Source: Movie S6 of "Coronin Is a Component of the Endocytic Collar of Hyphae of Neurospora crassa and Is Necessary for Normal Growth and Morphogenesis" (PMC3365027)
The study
The authors tag coronin with fluorescent proteins in living hyphae and compare a strain lacking the coronin gene (crn-1) with wild type, looking at hyphal growth and shape, endocytosis and the Spitzenkörper (Spk), a body of secretory vesicles associated with growing hyphal tips.

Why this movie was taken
It is part of the comparison of Spk behavior between strains. The caption gives the strain as wild type; the main text, however, cites this movie together with Movie S5 when discussing the coronin mutant, so the genotype is not fully certain. Living hyphae are stained with FM4-64 (red), a membrane dye that labels the plasma membrane, is taken up into internal membranes and also stains the Spk. Single-panel laser scanning confocal time-lapse, 44 frames. The frame interval and scale are not given for this movie; the methods give scan intervals of 0.5 to 4.5 s in general. No clock or scale bar is visible in the first and last frames.

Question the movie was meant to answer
How does the FM4-64-stained Spk behave over time, and how do hyphal shape and growth direction relate to it?

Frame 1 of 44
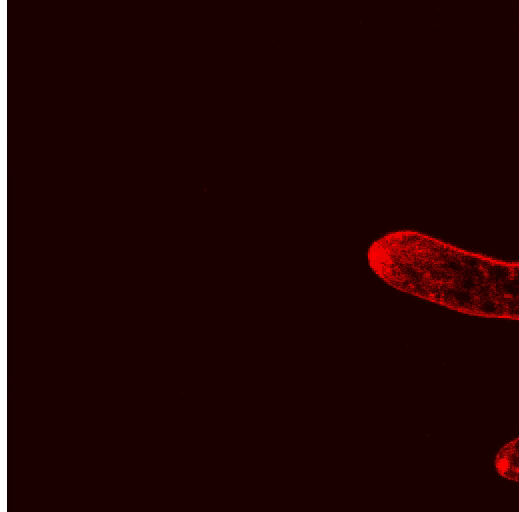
Two Neurospora hyphae are in view, each a tubular cell built to grow at one end. From other work, motors carry secretory vesicles along the cytoskeleton to the Spitzenkörper, which feeds them to the apical membrane. Their fusion adds membrane and delivers wall-building enzymes, while endocytosis in a collar behind the tip recovers excess membrane. Because the Spitzenkörper acts as a moving vesicle supply centre, its position should set where the wall expands, and so the hypha's direction and shape. Actin organizes and anchors it, which is why losing coronin might make it unstable; the strain here is captioned wild type, but that is not certain.

Both hyphae are now strongly polarized. In the larger one, FM4-64 outlines the plasma membrane and concentrates in a broad cap filling the apex, probably the Spitzenkörper merged with surrounding vesicles and apical membrane. The smaller hypha holds a more compact stained body just behind its tip. Dye inside the cytoplasm shows that internal membranes are already labelled, and the dark rounded gaps farther back are probably nuclei or other organelles that exclude it. The larger hypha's gently bent tube suggests that its growth axis has already shifted, though one frame cannot show whether either tip is extending.

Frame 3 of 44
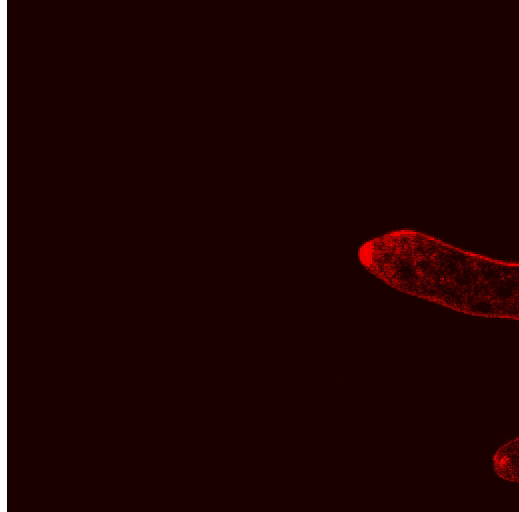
The larger hypha is extending, and its growth is being focused onto a narrower part of the apex. Its tip advances while the flanks farther back keep their outline, as expected if new wall is inserted at the tip and older wall has stiffened. The broad FM4-64 cap has given way to a compact body pressed against the apical membrane, probably the Spitzenkörper now distinct from the vesicles around it. Vesicles released from a smaller, more forward source would expand less wall sideways, which could explain why the rounded dome now tapers into a blunt snout, leaving a shoulder on the convex flank. In the vesicle supply centre model, a source that advances faster relative to its vesicle output also makes a narrower tube.

The smaller hypha barely advances, and its Spitzenkörper looks fainter and more dispersed. It may be loosening or slipping out of the focal plane; the cytoplasmic staining also dims in both hyphae, so intensity alone cannot show vesicle loss.

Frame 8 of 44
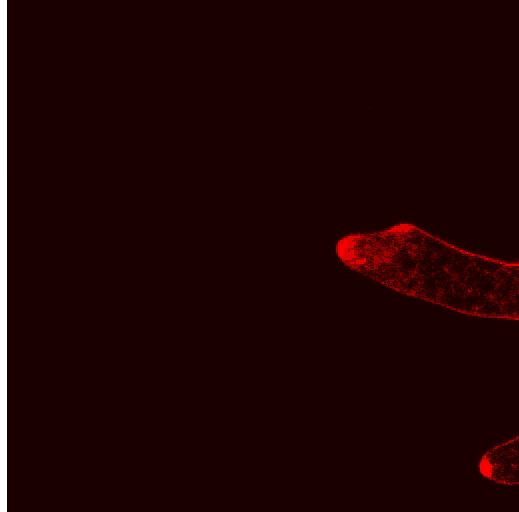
The larger hypha now shows membrane accumulating at two sites, which suggests that vesicle delivery is no longer confined to its apex. The tip extends at an unchanged pace, but FM4-64 also builds up at the shoulder on the convex flank, which bulges outward into a distinct knob. This amends my earlier reading: that flank is still deformable. Some vesicles may have stayed behind or been diverted when the main Spitzenkörper moved forward, perhaps starting a branch; locally concentrated endocytic membrane could stain similarly, though it would not by itself explain the bulge. The apical body enlarges but stays a dense cap for most of this stretch, and only at the end does it trail stained material into the cytoplasm. The snout keeps its width while the tube behind it becomes less conical, so the brief loosening has not yet broadened growth.

The smaller hypha first loses its Spitzenkörper almost completely while its tip creeps. Stain then appears abruptly as a dense cap against the apical membrane and the tip advances several times faster. Refocusing could contribute to the brightening, but the accompanying growth favours real Spitzenkörper reassembly.

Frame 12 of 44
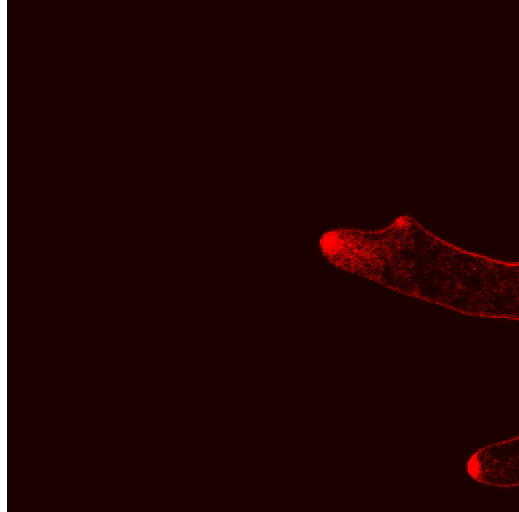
The larger hypha is now running two growth sites, with the apex clearly dominant. The knob on its flank keeps pushing outward and becomes more pointed, while its broad FM4-64 patch shrinks to a small spot just under the summit. That strengthens the case for a young branch: wall expansion there is probably being focused by a small vesicle cluster, perhaps an incipient Spitzenkörper, although endocytic membrane could still contribute to the staining.

At the main apex, the loosening I noted was temporary. The Spitzenkörper gathers into a dense, rounded body, with a diffuse stained zone behind it that probably holds vesicles in transit or recycling. By the end it sits slightly off-centre, nearer the knob-bearing side, and the tip has veered slightly that way while advancing. A vesicle supply centre steering wall insertion would do this, though the veering was already under way before the body moved off-centre.

The smaller hypha keeps its apical cap and extends about three-quarters as far, on a straighter course, supporting the link between a Spitzenkörper held at the apex and steady growth.

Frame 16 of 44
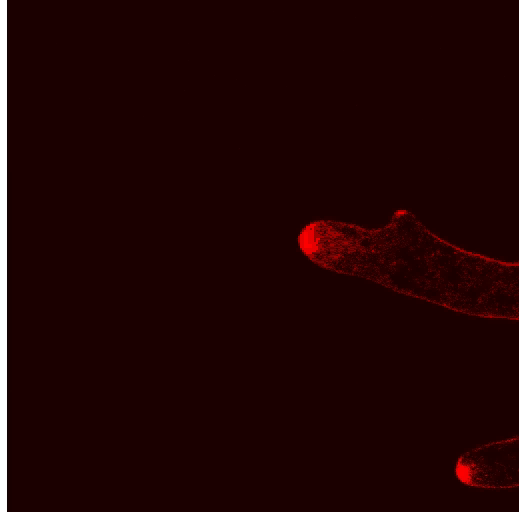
The larger hypha keeps the apex as its main growth site, but its vesicle supply is spreading across the dome. The rounded Spitzenkörper flattens into a broad cap against the apical membrane, and the tip swells as it advances, mostly on the knob-bearing side, leaving a shallow waist behind it. Both fit the vesicle supply centre model: the off-centre body noted earlier would expand that side more, and a wider source would widen the dome. Swelling wall could also be yielding to turgor. Dye saturation may hide a compact core within the cap.

The knob rises slowly and becomes more finger-like. Its spot sits on the tip-facing slope, nearly disappears, then returns as a small patch at the summit. Continued outgrowth strengthens the branch reading, though its vesicle cluster is probably small and unstable, or briefly out of focus.

The smaller hypha advances about half as far, bending slightly away from the larger one as its cap gathers toward that side, again linking Spitzenkörper position to direction.

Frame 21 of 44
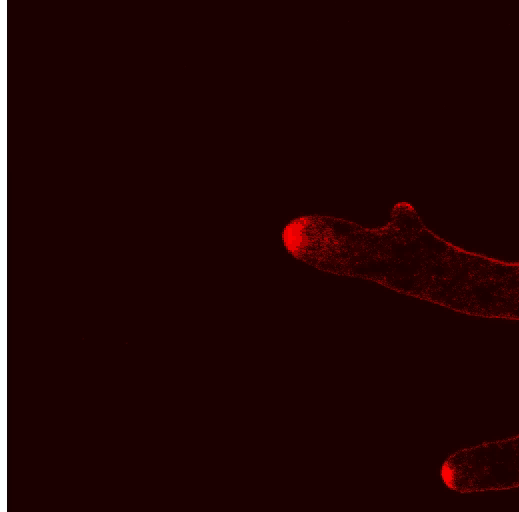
The young branch is now sustaining its own growth, and its vesicle supply is changing form. FM4-64 first gathers into a dense wedge under the knob's summit, then spreads into a thin crescent along the apical membrane as the knob lengthens and rounds into a small dome with a slight neck. This strengthens the branch reading: a concentrated vesicle cluster probably started focused expansion, and its spreading would distribute wall insertion over more of the dome. Dye in the plasma membrane or in endocytic membrane could also contribute to the crescent.

The main apex slows to about 60% of its previous pace. Its Spitzenkörper rounds up, briefly loosens into the stained zone behind it, then regathers against the membrane, and the tip makes one long step only after regathering. So the loosening does not stop wall insertion, but delivery may have weakened for a while; competition from the branch is another possible cause. The tip still veers toward the knob-bearing side, leaving its swollen head set off by a waist.

The smaller hypha holds its earlier pace, so it now nearly matches the slowed larger one. Its cap shifts shape but stays apical, while its tip becomes slightly blunter.

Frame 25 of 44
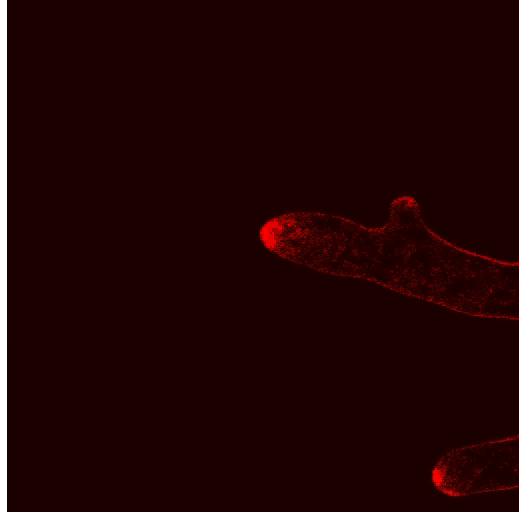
The branch lengthens about twice as much as it widens while its vesicle supply stays diffuse. Its FM4-64 crescent loosens into faint, grainy staining under the dome, then brightens on the slope facing away from the main tip, and the dome becomes blunt with nearly parallel sides. It grows without holding a stable, compact Spitzenkörper. In other Neurospora branches, endocytic patches first cap the young tip, and a Spitzenkörper appears as elongation quickens (PMC12387980), so part of this crescent may be endocytic membrane.

The main apex recovers its speed, advancing in uneven steps as it tapers. Its Spitzenkörper rounds up, then flattens against the membrane as a cap, ending with a stained spur on the branch-facing side. The longer steps end with the body flattened, so vesicle discharge may be pulsed, but so few frames cannot establish this.

The smaller hypha slows slightly, to less than half the pace of the faster main tip. Its Spitzenkörper shrinks and shifts away from the larger hypha, staining spreads along that flank, and the tip bulges and turns that way. This fits a steering role, although turn and shift appear together and neither clearly leads.

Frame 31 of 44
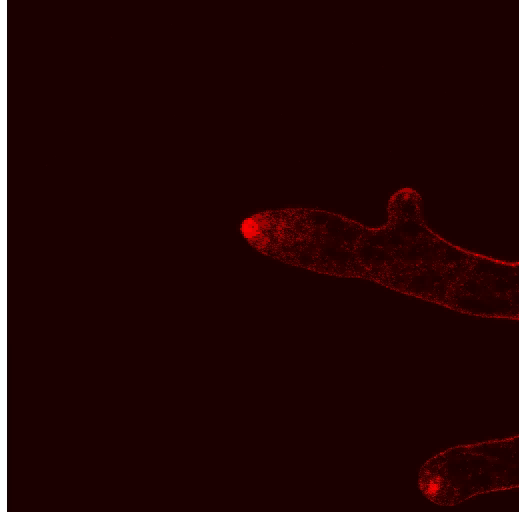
The two hyphae now behave oppositely as their Spitzenkörper take different courses. In the larger one, the Spitzenkörper first spreads and loosens into the stained cytoplasm behind it while the apex barely advances. It then condenses into a small round body against the apical membrane, and the tip speeds up and tapers, as expected when vesicle release is concentrated on less wall. This weakens my suggestion that flattening marks pulsed discharge: here the faster steps accompany a compact body.

In the smaller hypha, FM4-64 staining slides along the flank facing away from its neighbour, and that flank bulges while the tip is still advancing. Only afterwards does the Spitzenkörper withdraw from the membrane, leaving a gap, and forward extension then nearly stops. Most of the swelling therefore came from a supply spread along the flank; the withdrawal accounts better for the arrest than for the swollen head. Weakened actin anchoring is one possible cause of the withdrawal.

The branch keeps lengthening and widening. Its crescent wanders across the dome before a small spot appears beneath the summit, perhaps a Spitzenkörper reforming.

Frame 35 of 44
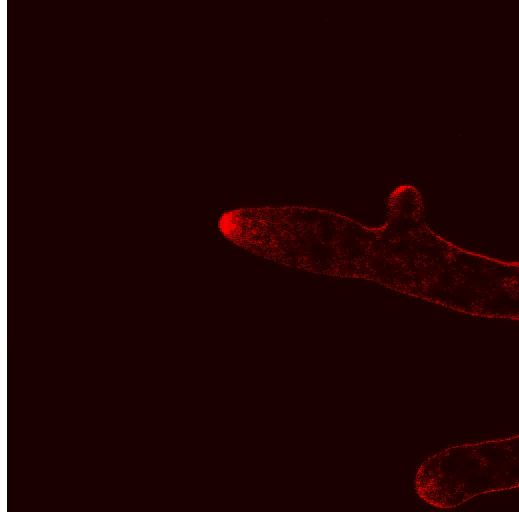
The main apex now extends at a nearly even pace while its Spitzenkörper keeps changing shape. The round body flattens into a cap, fills the apex as a wedge, sends a short spur backward along the flank away from the branch, then regathers as a cap. Neither a compact nor a flattened body goes with faster steps here, which weakens both of my earlier speed links; keeping the vesicle supply close to the apical membrane probably matters more. The narrow, tapered tip still fits a supply confined to the apex.

The smaller hypha shows the contrast. Its withdrawn Spitzenkörper breaks into scattered grains, and stained material then collects briefly and weakly near the front membrane without rebuilding a compact body. The tip barely advances and stays swollen, as expected if vesicle delivery is unfocused, although focal drift could hide a remnant.

The branch loses the spot I thought might be a reforming Spitzenkörper. FM4-64 brightens instead as a crescent that shifts toward the slope facing the main tip, while outgrowth slows modestly.

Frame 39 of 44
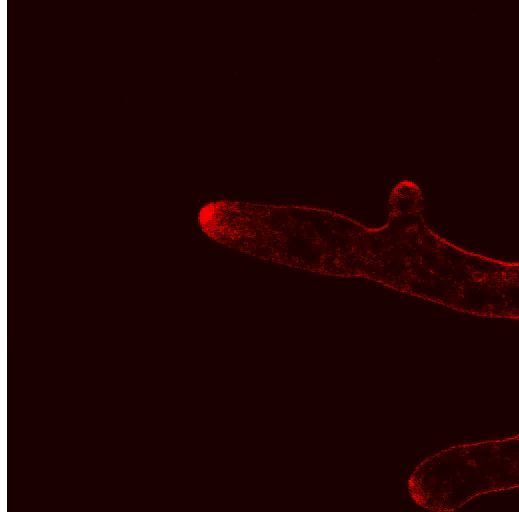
The smaller hypha is starting to grow again as its vesicle supply returns to the membrane. Scattered FM4-64 grains first gather into a patch against the front membrane, the patch thins, then it refills as a broader cap, and the largest forward step comes only at the end. That order fits rebuilt vesicle delivery driving wall insertion. The cap is still a layer rather than a compact Spitzenkörper, and its small size leaves room for focal drift; the outermost edge of the bulged flank now lies outside the field.

In the larger hypha, the apex averages the same pace as before but unevenly: it takes long steps while its Spitzenkörper is gathered near the front, then slows to little more than half as the body broadens into a cap spanning the dome, and the tip becomes blunter. The same supply spread over more wall would do this. The body then rounds up nearer the branch-facing side, and the tip continues veering that way, again consistent with steering.

The branch lengthens slowly without obvious widening while its crescent recentres on the summit, so expansion is probably becoming more polarized. A dark core ringed by stain may be an organelle occupying it.

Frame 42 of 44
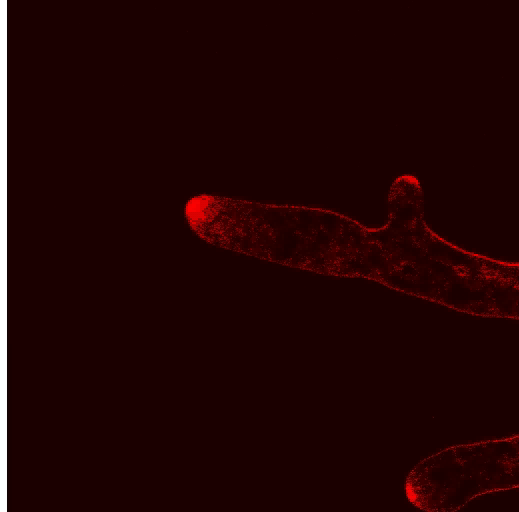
The branch is now growing mainly outward, and its vesicle supply is more tightly focused. Its FM4-64 crescent shortens and thickens into a cap at the summit, slightly toward the side facing away from the main tip, while the dome advances without widening and the bulb becomes a finger. This strengthens the earlier sign of polarization, though the cap is not yet a distinct Spitzenkörper. The dark core disappears, so whatever excluded the dye has moved or left focus.

The main Spitzenkörper spreads into a crescent lining the apex as the tip takes its longest step, then regathers as a large body on the branch-facing side during the shortest. That weakens my explanation of slowing by spreading. The off-centre body and continued veering again support steering.

The smaller hypha gathers its cap into a compact body on the side facing away from its neighbour, then presses it against the membrane. It advances only slightly, so reassembly has not yet restored rapid growth.

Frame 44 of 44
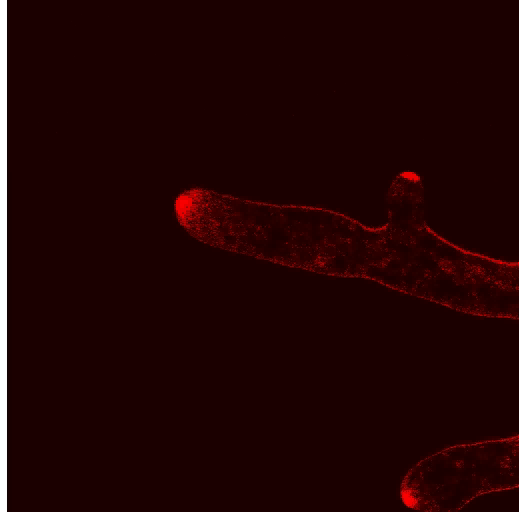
The smaller hypha is recovering: its rebuilt vesicle supply now accompanies extension at about its early pace. Its Spitzenkörper thickens into a rounder body against the membrane on the side facing away from its neighbour, and the tip advances that way about 60% as far as the main one. This supports reassembly preceding growth.

The main apex extends steadily while its Spitzenkörper loosens into a graded haze across the dome, then condenses into a smaller body nearer the front. The branch-facing shoulder has swelled, probably a trace of earlier off-centre delivery. The branch lengthens without widening as its cap becomes a dense lens under the summit, still not a clear Spitzenkörper.

Across the movie, the clearest link is that losing the Spitzenkörper from the smaller apex coincides with near-arrest. Displacement and growth direction agree there and in the larger tip's late veering, but smaller offsets do not predict turns, and shape does not predict speed. Wild-type Neurospora hyphae usually keep a centred, permanent Spitzenkörper (PMC6613077), so this instability would fit the coronin mutant. Yet the study's Movie S2 also shows one disassembling in a normal hypha, and stress from imaging is possible, so this movie cannot settle the genotype.

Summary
A hypha grows by delivering wall-building vesicles to its apex, and the Spitzenkörper (Spk) concentrates that delivery. Times are frame numbers because no interval is given.

In the larger hypha, the apical FM4-64 cap became compact by frame 3 and the dome narrowed. By frame 8, stain also gathered on the convex flank, which bulged and became a branch. The apex stayed dominant while its Spk alternated between rounded body, cap and haze. It slowed to about 60% of its usual pace in frames 16–21 and again in frames 25–28, then recovered. Swellings and a waist remained as a record in the wall.

The branch lengthened and widened under a diffuse, wandering crescent until about frame 34. It then lengthened without widening, and stain concentrated at the summit by frames 42–44.

The smaller hypha lost its Spk twice. The first time (frames 2–4) its tip crept until a cap reappeared at frame 5; it then grew steadily to about frame 21. Stain later slid along the outer flank, which bulged (frames 25–29). The Spk then withdrew (30–31) and scattered (32–35), and the tip nearly stopped. It regathered from frame 36, and extension was back to about its early pace by frames 42–44.

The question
The movie answers this partly. The Spk is dynamic: it reshapes, shifts sideways and, in the smaller hypha, twice disperses and reforms. The clearest link is with growth itself: both losses coincide with near-arrest and both returns with renewed extension. The swelling mostly preceded the second loss, following stain along the flank. Position and direction agree during the smaller tip's outward turn (frames 25–33) and the larger tip's late veering (37–44), but which leads is unclear, and smaller offsets in the larger tip do not predict its turns. Spk roundness does not predict the next step's size in either hypha, whereas in Botrytis, hyphae with rounder vesicle clusters elongate faster (PMC12704382).

These are correlations from two hyphae without a scale or interval. Focus, clipped signal in many frames and coarse image resolution limit Spk and single-step readings, and the smaller hypha's outer flank leaves the field late on. Wild-type Neurospora hyphae typically keep a centred Spk (PMC6613077), and those in Movie S1 are smoother than these, while the mutant in Movie S5 is more knobbly. But Movie S2 shows Spk loss and a bulge in a normal hypha. With the genotype disputed, this movie cannot show what coronin does.

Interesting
The branch arose from the flank of the frame 1 dome, just as the main Spk narrowed and advanced. Vesicles left behind may have seeded a second growth site. I am confident of the location, much less of the cause. In other Neurospora branches, endocytic patches cap the young tip before a Spk appears (PMC12387980), so the branch's stain could also be endocytic. Imaging fimbrin, exocyst and an Spk marker together through many such events would separate these.

Wild-type apices usually slow while a lateral branch forms (PMC6613077). Here the main apex kept its pace as the knob emerged (frames 3–16) and slowed only later, when the branch was already elongating. Vesicle supply may have exceeded what the apex needed at first. I am moderately sure of the timing. Calibrated growth rates through many branchings, in both strains, would test this.

The two hyphae bent away from each other. Neurospora hyphae are known to avoid neighbours (negative autotropism, cited in PMC6613077), but one pair may diverge by chance, so my confidence is low. Comparing turning in paired and isolated hyphae, in both strains, would test it.

